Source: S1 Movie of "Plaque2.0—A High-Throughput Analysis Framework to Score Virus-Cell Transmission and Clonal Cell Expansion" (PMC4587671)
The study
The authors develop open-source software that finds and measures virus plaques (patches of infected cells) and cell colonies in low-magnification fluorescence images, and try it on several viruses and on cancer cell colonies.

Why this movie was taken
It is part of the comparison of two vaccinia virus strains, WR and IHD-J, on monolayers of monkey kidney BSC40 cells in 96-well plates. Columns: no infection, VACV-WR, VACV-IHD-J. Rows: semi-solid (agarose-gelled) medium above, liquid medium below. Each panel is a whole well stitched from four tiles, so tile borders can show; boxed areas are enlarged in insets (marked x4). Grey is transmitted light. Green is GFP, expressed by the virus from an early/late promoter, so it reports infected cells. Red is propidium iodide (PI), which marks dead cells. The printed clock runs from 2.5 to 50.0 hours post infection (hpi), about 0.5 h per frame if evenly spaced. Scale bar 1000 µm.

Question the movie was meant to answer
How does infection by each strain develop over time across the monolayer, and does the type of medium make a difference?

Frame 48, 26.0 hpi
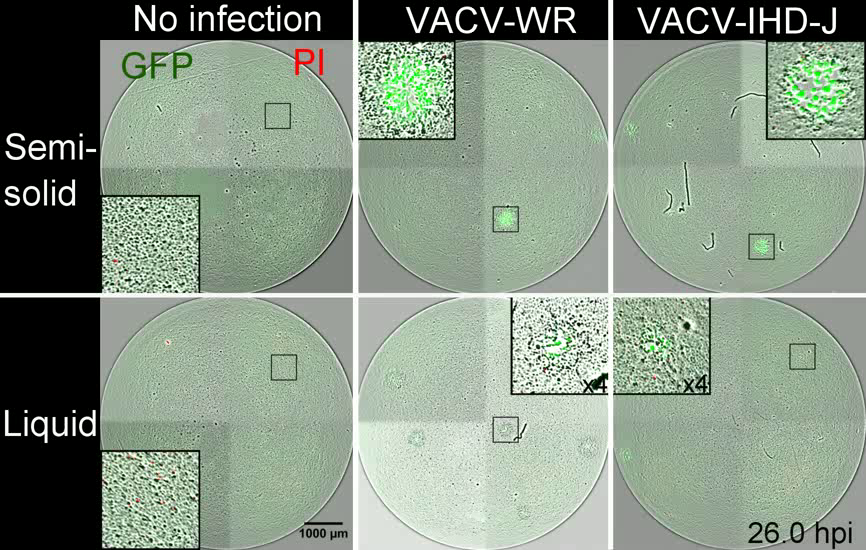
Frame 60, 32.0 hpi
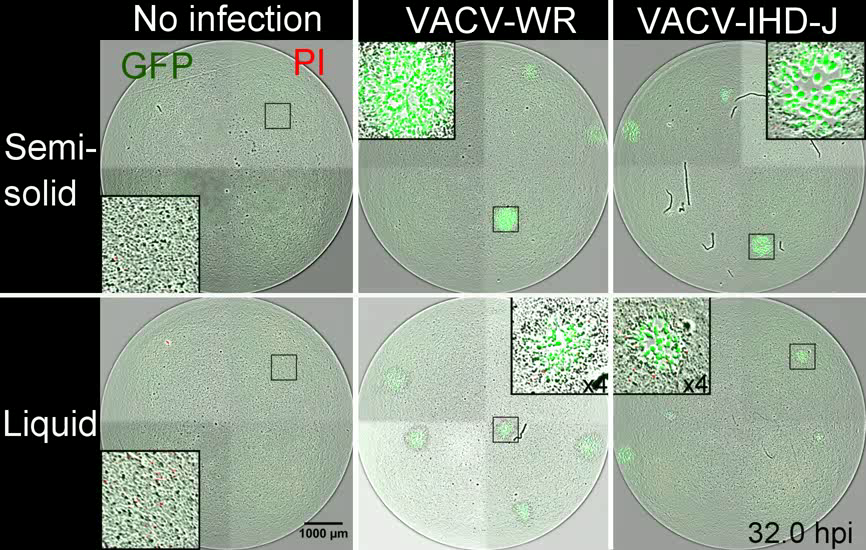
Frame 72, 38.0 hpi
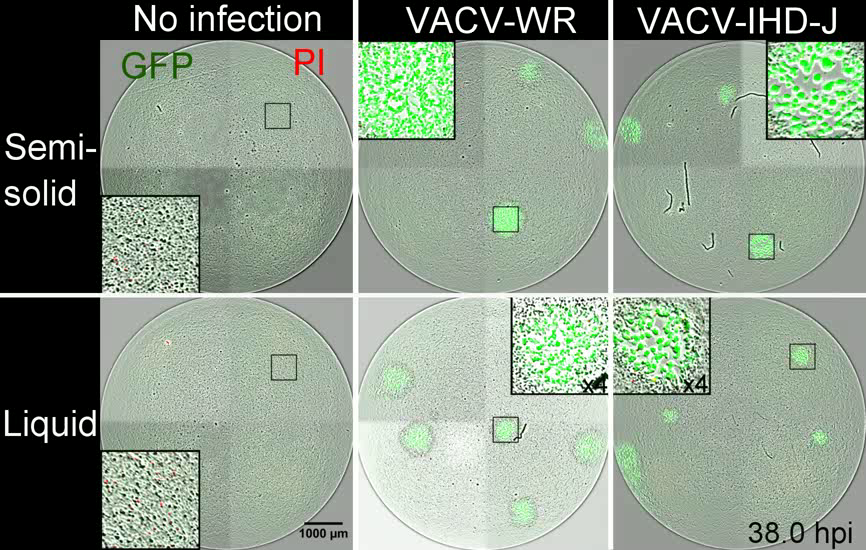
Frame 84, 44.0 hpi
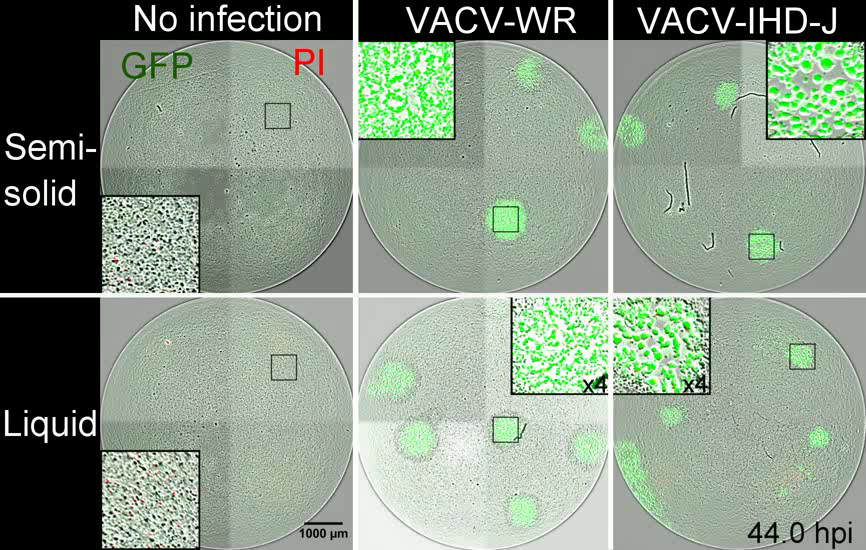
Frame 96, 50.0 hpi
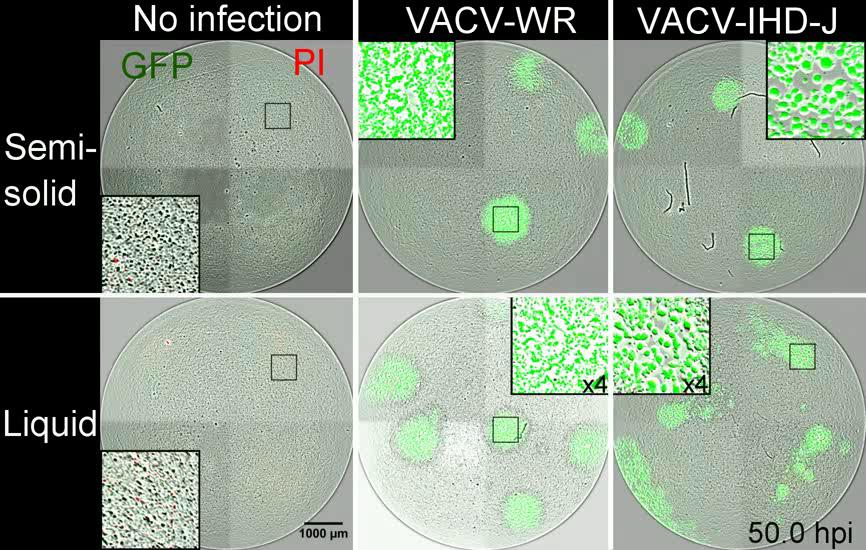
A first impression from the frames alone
IHD-J tails diverge within one well, and the wall-hugging tail differs in form from the others. Seen: two foci on opposite walls trail toward the same end of the well, the boxed focus trails toward the other end, and the mid-well focus sends small satellites inward. The side-wall tail is an almost continuous band that follows the curve of the wall, lengthening by about 1 mm between 38 and 44 hpi. Elsewhere the satellites are mostly separate patches that later enlarge and partly merge. Known: convection can carry released virus into comets and satellites. Inference: infection may be recording a map of local flow, with slow flow or virion retention along the wall giving dense seeding and faster or more mixed flow giving sparse seeding. Tail shape would then report hydrodynamics as much as viral release.

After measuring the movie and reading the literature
Virus tails in one well point different ways
In one well of liquid medium, all four large patches of vaccinia IHD-J infection grew tails and no single direction fits them; currents carrying released virus are the likely but unmeasured cause, and whether the wall itself made one tail a dense band cannot be told from a single, older patch.

What is missing comes first. No flow, bead, temperature or tilt data exist here, and there is one wall focus in one well. The cause is therefore inferred, and a special wall effect is undecided.

Vaccinia IHD-J releases more virus into the medium than WR, and in liquid its patches grow comet tails made partly of satellites. The first reader noticed that tails in one well disagree in direction and that the wall tail is a band.

The observation is real. All 4 of 4 large IHD-J foci in liquid grew tails: -56 degrees along the wall and -117 on the right (both to the bottom), 153 for the boxed focus (to the top), and about 5, inward, for a weak late tail. S2 Movie, used for measuring, is the same wells and no replicate. The wall front advanced 0.8-1.05 mm from 38 to 44 h. Three tailed foci reach elongation 2.35-2.44; the fourth reaches only 1.46, hardly above WR foci (up to 1.39 in liquid, 1.37 in gel when uncut). The two measurable IHD-J gel foci are 1.05 and 1.22.

The contrast in form is weaker than it looked. The wall tail began as separate patches and a glowing arc smooths it. It is also the oldest, starting at 36 h against 44, 45 and 49 h. At equal age it is fuller than the right tail (1.00 against 0.79 at +6 h), but the boxed tail is fuller than it at +4 h (1.00 against 0.88). Age may be enough.

That moving medium sets tail direction is likely and mostly known. The source paper names convective micro-currents. The nearest other paper shows that tilting the plate aligns adenovirus comets, and a simulation turns satellites into comets under one uniform flow.

What is left is descriptive: directions differ with position inside a small well, here and in the Fig 1B well, which the text and figures I viewed do not discuss. A pattern of inflow along one axis and outflow along the other fits the nine tails of these 2 wells (mean cosine 0.90; uniform 0.16), but the movie's four alone do not reach significance (chance 0.064), the pattern was picked after looking, and Fig 1B was read by eye. Larger wells show locally parallel comets. It is a lead, not a finding. Beads in replicate wells, with the plate rotated, would test it. For now, comet shape and orientation should be read with the position and age of the focus in mind.

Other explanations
1) Age and output of the source focus explain the FORM. For: the wall focus passes threshold at 25.5 h, the others at 29.5-35 h; its tail is earliest; the boxed tail reaches 1.00 at +4 h and the right tail fills from 0.33 to 0.79. Against: the right tail is still sparser at equal age. Does not explain directions. About 40% as sole cause of form.
2) Chance independent infections lined up. For: some satellites lie up to about 1.8 mm away. Against: late, mostly one-sided, absent in gel. Under 5%.
3) Medium moved by stage or handling and not by heat. For: imaging every half hour with a moving stage. Against: Fig 1B, an endpoint assay fixed at 48 h, looks the same. Not excluded; about 20% as a contributor.
4) Optical or display artefact. For: wall arc, colour scale that saturates. Against: separate infected cells resolved inside the band. Under 5% for the whole effect, but it exaggerates smoothness.
5) Directed cell-to-cell spread or cell alignment at the wall. Against: near-wall foci in IHD-J gel and WR liquid show no band by eye, and detached patches precede the band. About 5%.

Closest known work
Nearest: PMC7449217 (opened): adenovirus comets form by convection and tilting the plate aligns their direction (citing its reference 72, not opened). Same: tail direction follows medium flow. Differs: virus, and no map of direction within one well in the passages read.
PMC4587671 (source, opened): same virus and well; comets attributed to convection; no analysis of direction or wall form seen.
PMC4863613 (opened): simulates VACV IHD-J with one uniform flow of 0.5 um/s; satellites fuse into a comet; says the velocity field has been difficult to estimate.
PMC10269806 (opened): IHD-J comets as EV spread by convection; no direction analysis.
PMC7423605 (opened): no match for comet, convection or tilt.
Left as new: only the description that directions differ with position inside one small well (4 tails here, 5 in Fig 1B), and a tentative pattern for them.

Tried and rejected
Thresholded-component connectivity as continuity score: jumps between 0 and 1 because the core splits; replaced by bin occupancy. Threshold 6.0: one tail never detected, script stopped, so continuity was compared at 3.0 and 4.2 only. Centroid-shift control: windows caught insets or borders, discarded; replaced by component shape, where inset, border and text objects were ignored. S3 Movie as replicate: not testable. Uniform, inward radial and rotating flow: poor fits. Literature searches for multiwell flow and flow-directed comets: nothing closer. Not measured: propidium iodide and cell density along the wall.

